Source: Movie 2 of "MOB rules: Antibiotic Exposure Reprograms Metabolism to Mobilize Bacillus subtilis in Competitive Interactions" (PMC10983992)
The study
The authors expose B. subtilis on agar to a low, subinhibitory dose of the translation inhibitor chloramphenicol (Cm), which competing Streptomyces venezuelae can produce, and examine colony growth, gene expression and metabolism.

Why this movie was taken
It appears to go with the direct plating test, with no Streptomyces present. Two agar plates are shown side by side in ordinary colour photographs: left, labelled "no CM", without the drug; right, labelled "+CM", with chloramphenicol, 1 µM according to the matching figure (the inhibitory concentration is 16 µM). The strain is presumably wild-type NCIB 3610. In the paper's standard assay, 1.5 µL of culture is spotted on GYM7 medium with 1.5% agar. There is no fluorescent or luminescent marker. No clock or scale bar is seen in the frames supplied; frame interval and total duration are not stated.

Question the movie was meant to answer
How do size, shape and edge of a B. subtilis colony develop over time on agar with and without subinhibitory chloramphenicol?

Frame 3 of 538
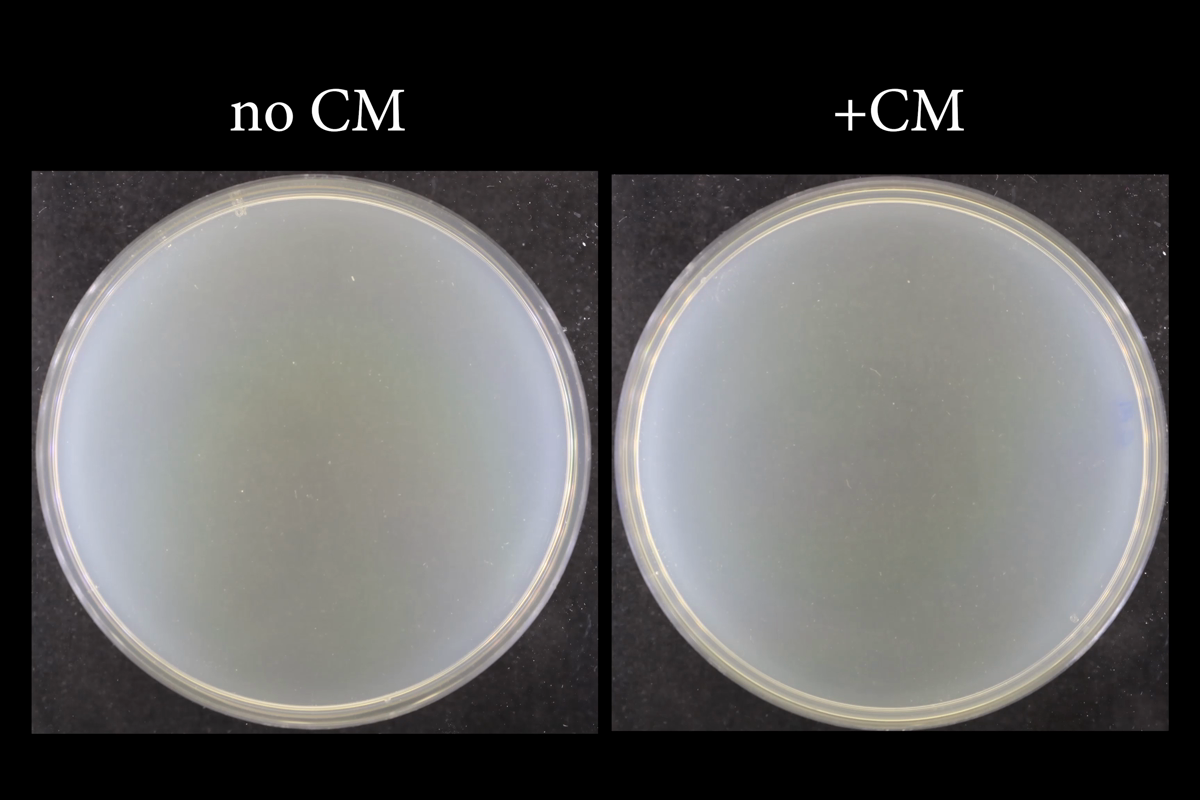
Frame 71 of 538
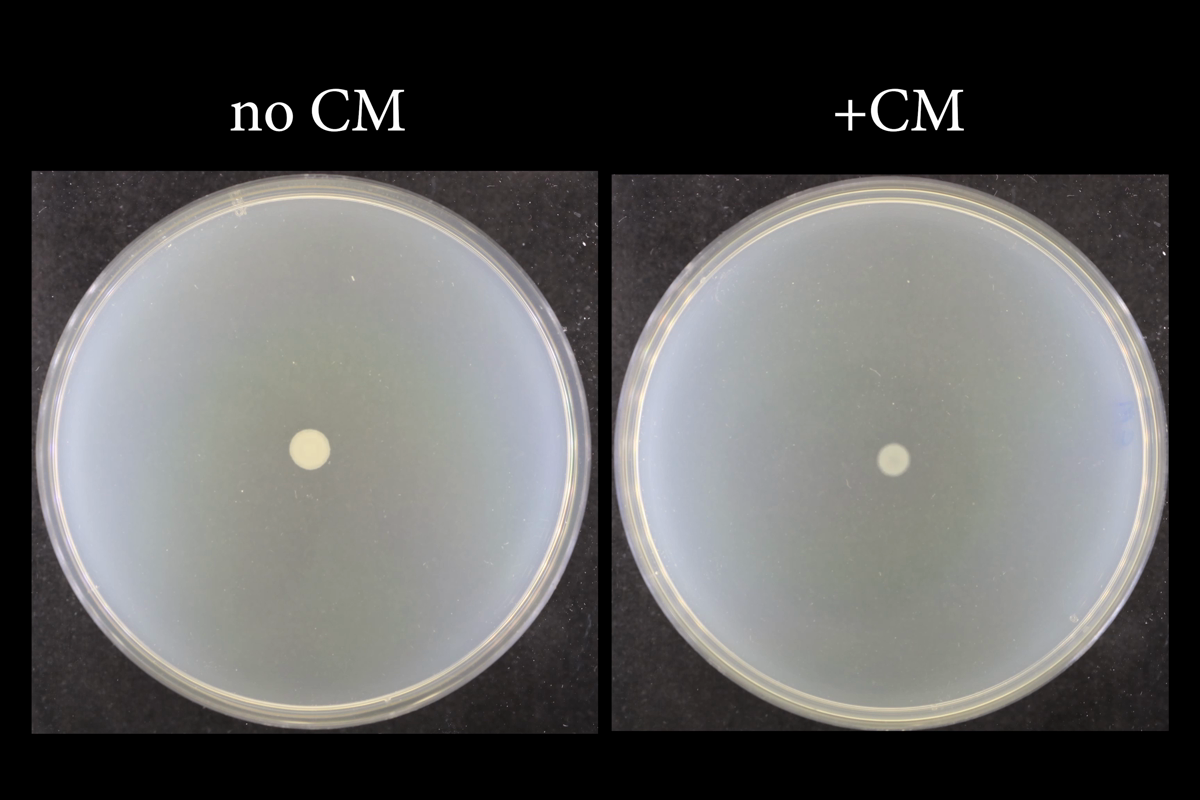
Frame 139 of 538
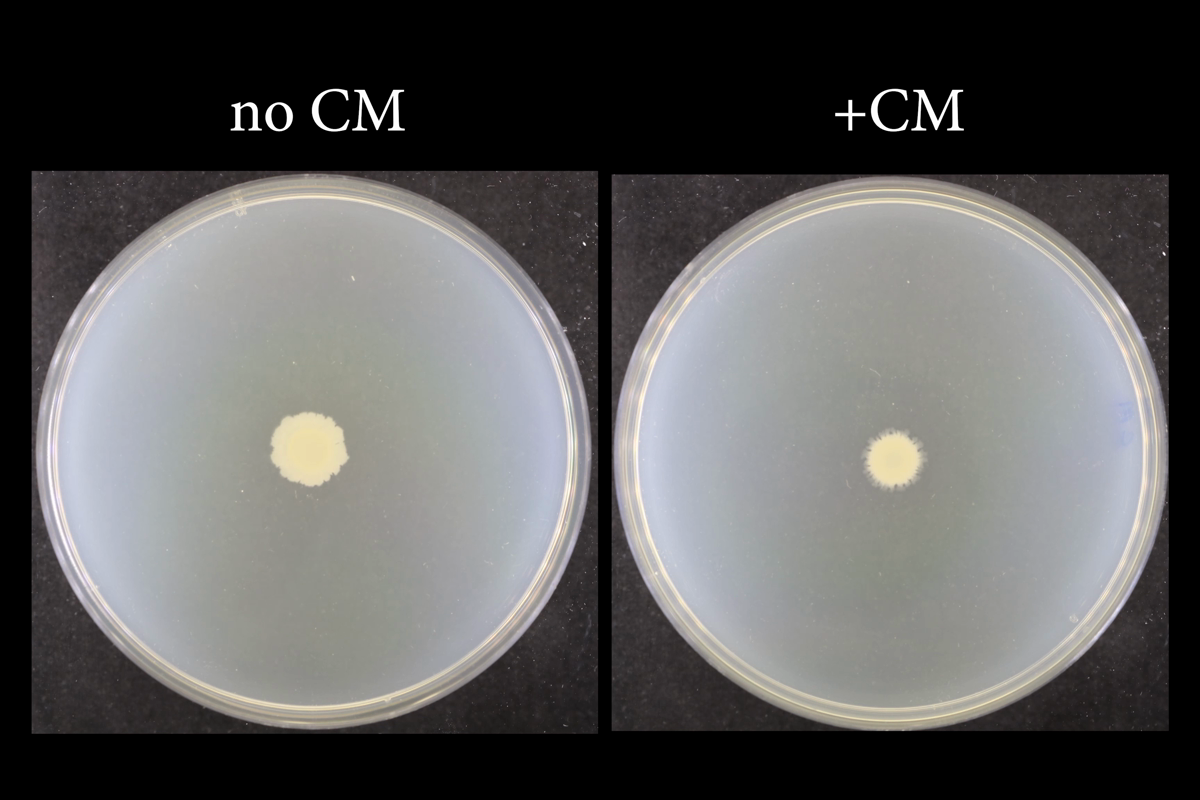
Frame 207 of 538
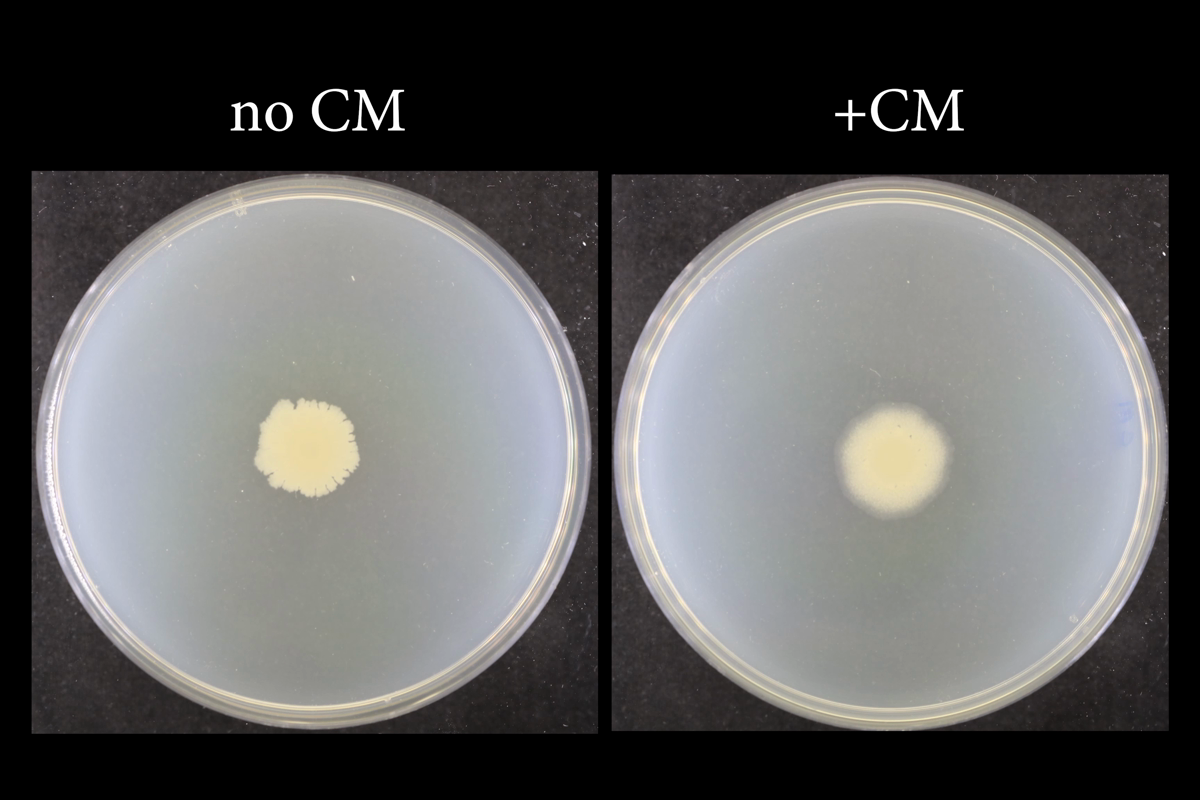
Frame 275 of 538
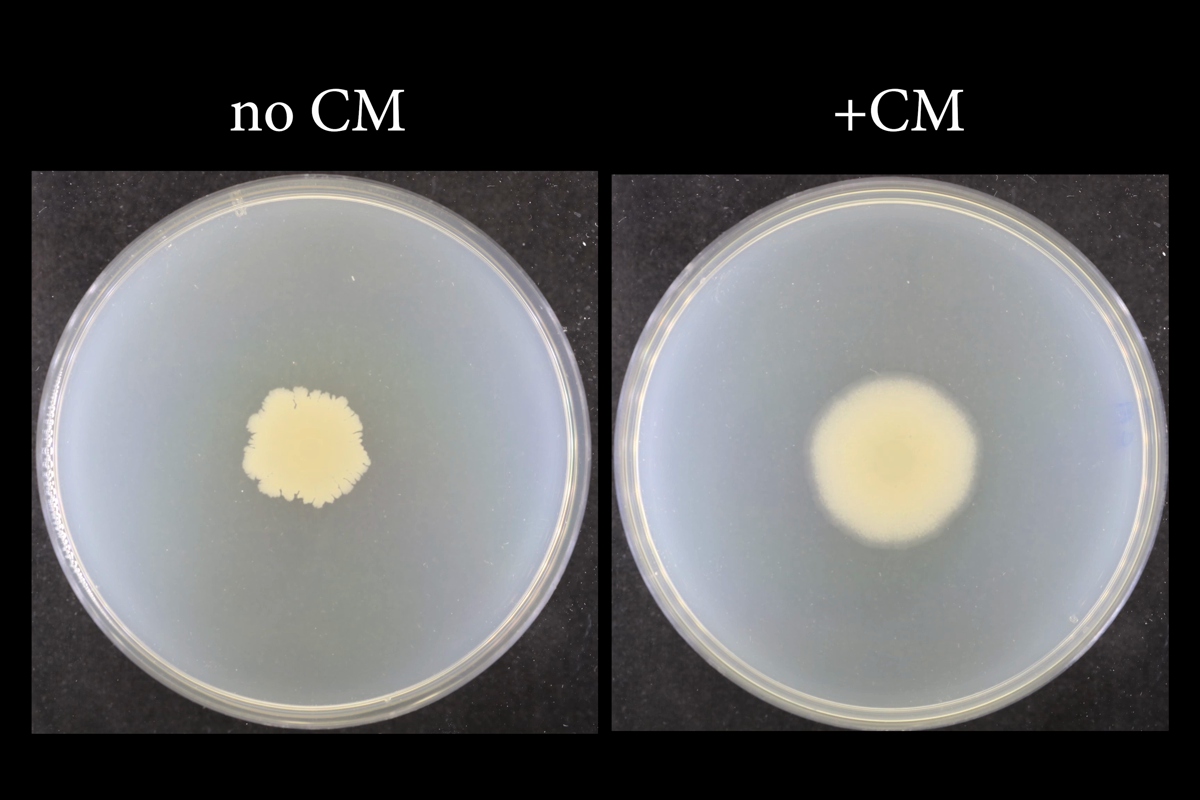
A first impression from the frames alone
Treated cells first send out separate fingers, which then fuse into a smooth sheet: an uneven front that heals itself. Frames: the smooth disc grows fine projections by about frame 108 and distinct narrow fingers by frames 123-139; these fuse into a translucent skirt by about frame 173, leaving a ring of small gaps that are nearly filled by frame 215. The untreated front also becomes toothed but keeps its clefts. Inference: the drug may not prevent fingering; it may let neighbouring fingers rejoin, for example once surfactin and hydrated matrix build a continuous wet film. The key difference would then be healing of the front rather than its first roughening.

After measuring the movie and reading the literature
Drug-treated colony turns jagged, then smooths itself
In the one plate filmed with a low dose of chloramphenicol, a soil-bacterium colony first grew a jagged edge and then, as it began to spread quickly, its teeth merged and the edge became smooth, while the edge of the one untreated colony stayed toothed.

What could not be tested comes first. These are whole-plate photographs with one plate per condition; nothing in them measures surfactin, matrix or water, and no replicate plates exist.

A Bacillus subtilis colony on low chloramphenicol ends as a smooth, hazy disc, while an untreated one stays small and toothed. The first reader noticed that the treated colony is toothed first. The pixels confirm this, in 1 of 1 treated colony. Edge roughness rises from 0.27 px (frame 92) to 1.17 (frame 132) and falls to 0.50 (frame 200) and 0.40 (frame 230); a doubled threshold gives the same curve. Gaps behind the rim reach 126 px in total at frame 144 and 9 px by frame 216. Of 19 gaps marked at frame 139, all had filled by frame 205. The untreated edge roughens in pixels, but relative to its radius stays near 2% until about frame 290.

The interpretation survives only in part. Untreated clefts also close where they stand: 10 of 10 marked at frame 139 had filled by 173, against 11 of 19 treated gaps. They look permanent because their open end moves outward with the colony. Closing is therefore not special to the drug. What differs is the front: the treated front stops extending clefts as its speed doubles, from 0.22 to 0.44 px per frame. Fingers rarely bridged ahead of a gap (1-2 of 22-24).

I read the sequence as the start of sliding: a rough edge whose fingertips fan out and merge into a film. A separate film overrunning the teeth, or speed alone, remains possible. Beside Streptomyces in Movie 1, the rise and fall is clear in 1 of 2 colonies and inconclusive in the other; an outer colony only roughens. Movie 3 could not test it. The left panel has a time cut at frames 129-130, so exact timing between plates should not be compared. Scallops return from about frame 460.

The paper shows the contrast at single times and draws a smooth disc becoming a smooth halo; I found no mention of the toothed stage. Supplement pages S1, S3 and S6 were read as captions only. The kind of event is known: sliding cells form tendrils, then a film fills the voids (PMC1501027), and merging swarm tendrils leave holes (PMC4616241). Earlier mutants show surfactin and exopolysaccharide are needed for this sliding (PMC5821984), but their role in the smoothing is inference. What is left as new is a measured rise and fall of the edge at the onset of antibiotic-induced sliding.

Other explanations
1. A separate thin film emerges and overruns the teeth, rather than the fingers fusing (about 35% as the literal mechanism; a variant of the best reading, so not additive). For: faint halo beyond the teeth in Movie 1 at about f77-91; few gaps bridged. Against: the contour at f140-165 still carries lobes of individual fingers. Whole-plate photographs cannot settle it.
2. Kinetics only: a faster front outruns and closes clefts, with no wetting change (about 20%). For: clefts zip in both plates; roughness falls as speed rises. Against: none decisive; no wetting measurement exists.
3. Plate-to-plate difference in moisture or agar (about 10%). One plate per condition. Against: Movie 1 has different edge behaviour on two sides of one colony.
4. Blurred skirt hiding teeth (under 5%). Against: same fall at twice the threshold; gaps reach 0.96-0.98 of surrounding brightness.
5. Agar specks taken for gaps (under 3%). Against: earlier specks masked, no gaps at f84-96.

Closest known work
Nearest: PMC1501027 (passages read). B. subtilis hag mutant slides in two stages, tendrils first, then a film that fills the voids between them; surfactin-dependent, film needs enough K+ and nutrients. Same: order of events and filling. Differs: defined semi-solid medium, flagella-less strain, large tendrils, no antibiotic. Left as new: the sequence in wild type on firm agar with chloramphenicol, with numbers, and its timing at the speed-up.
PMC4616241 (passages read): uneven advance and merging at a swarm front leaves bacteria-free holes; tendrils of 3610 merge at the base. Differs: flagellar swarming on soft agar.
PMC5821984 (passages read): discovery of Streptomyces-induced sliding; needs srfAA and epsH, not hag. No early edge sequence in the passages read.
PMC4403855 (passages read): dendrites with srfA, then petals with matrix expression. Differs: other medium, petals rather than a smooth sheet.
PMC13689557 (passages read): same group, resistance reporters; no finger stage found.
PMC5374384 (opened): surfactin/matrix-dependent expansion; no fusion in the parts read.

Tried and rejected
First contour at threshold 8 without speck removal gave false roughness (sd 6 px at f215) and failed late; replaced in a check. Closed-area column in a check and skirt width in a check leaked into the background; not used. First arrival-order script printed nothing; repeated in a check, output cut off after threshold 15. Test that fingers bridge ahead and enclose holes: only 1-2 of 22-24 gaps. Test that untreated clefts persist in place: failed, they fill. Movie 1 values after about f103 are spoiled by touching colonies, lateral sectors show no consistent peak (lower W only 0.38 -> 0.43; upper E 0.46 -> 0.32), and output for the last colony was cut off.

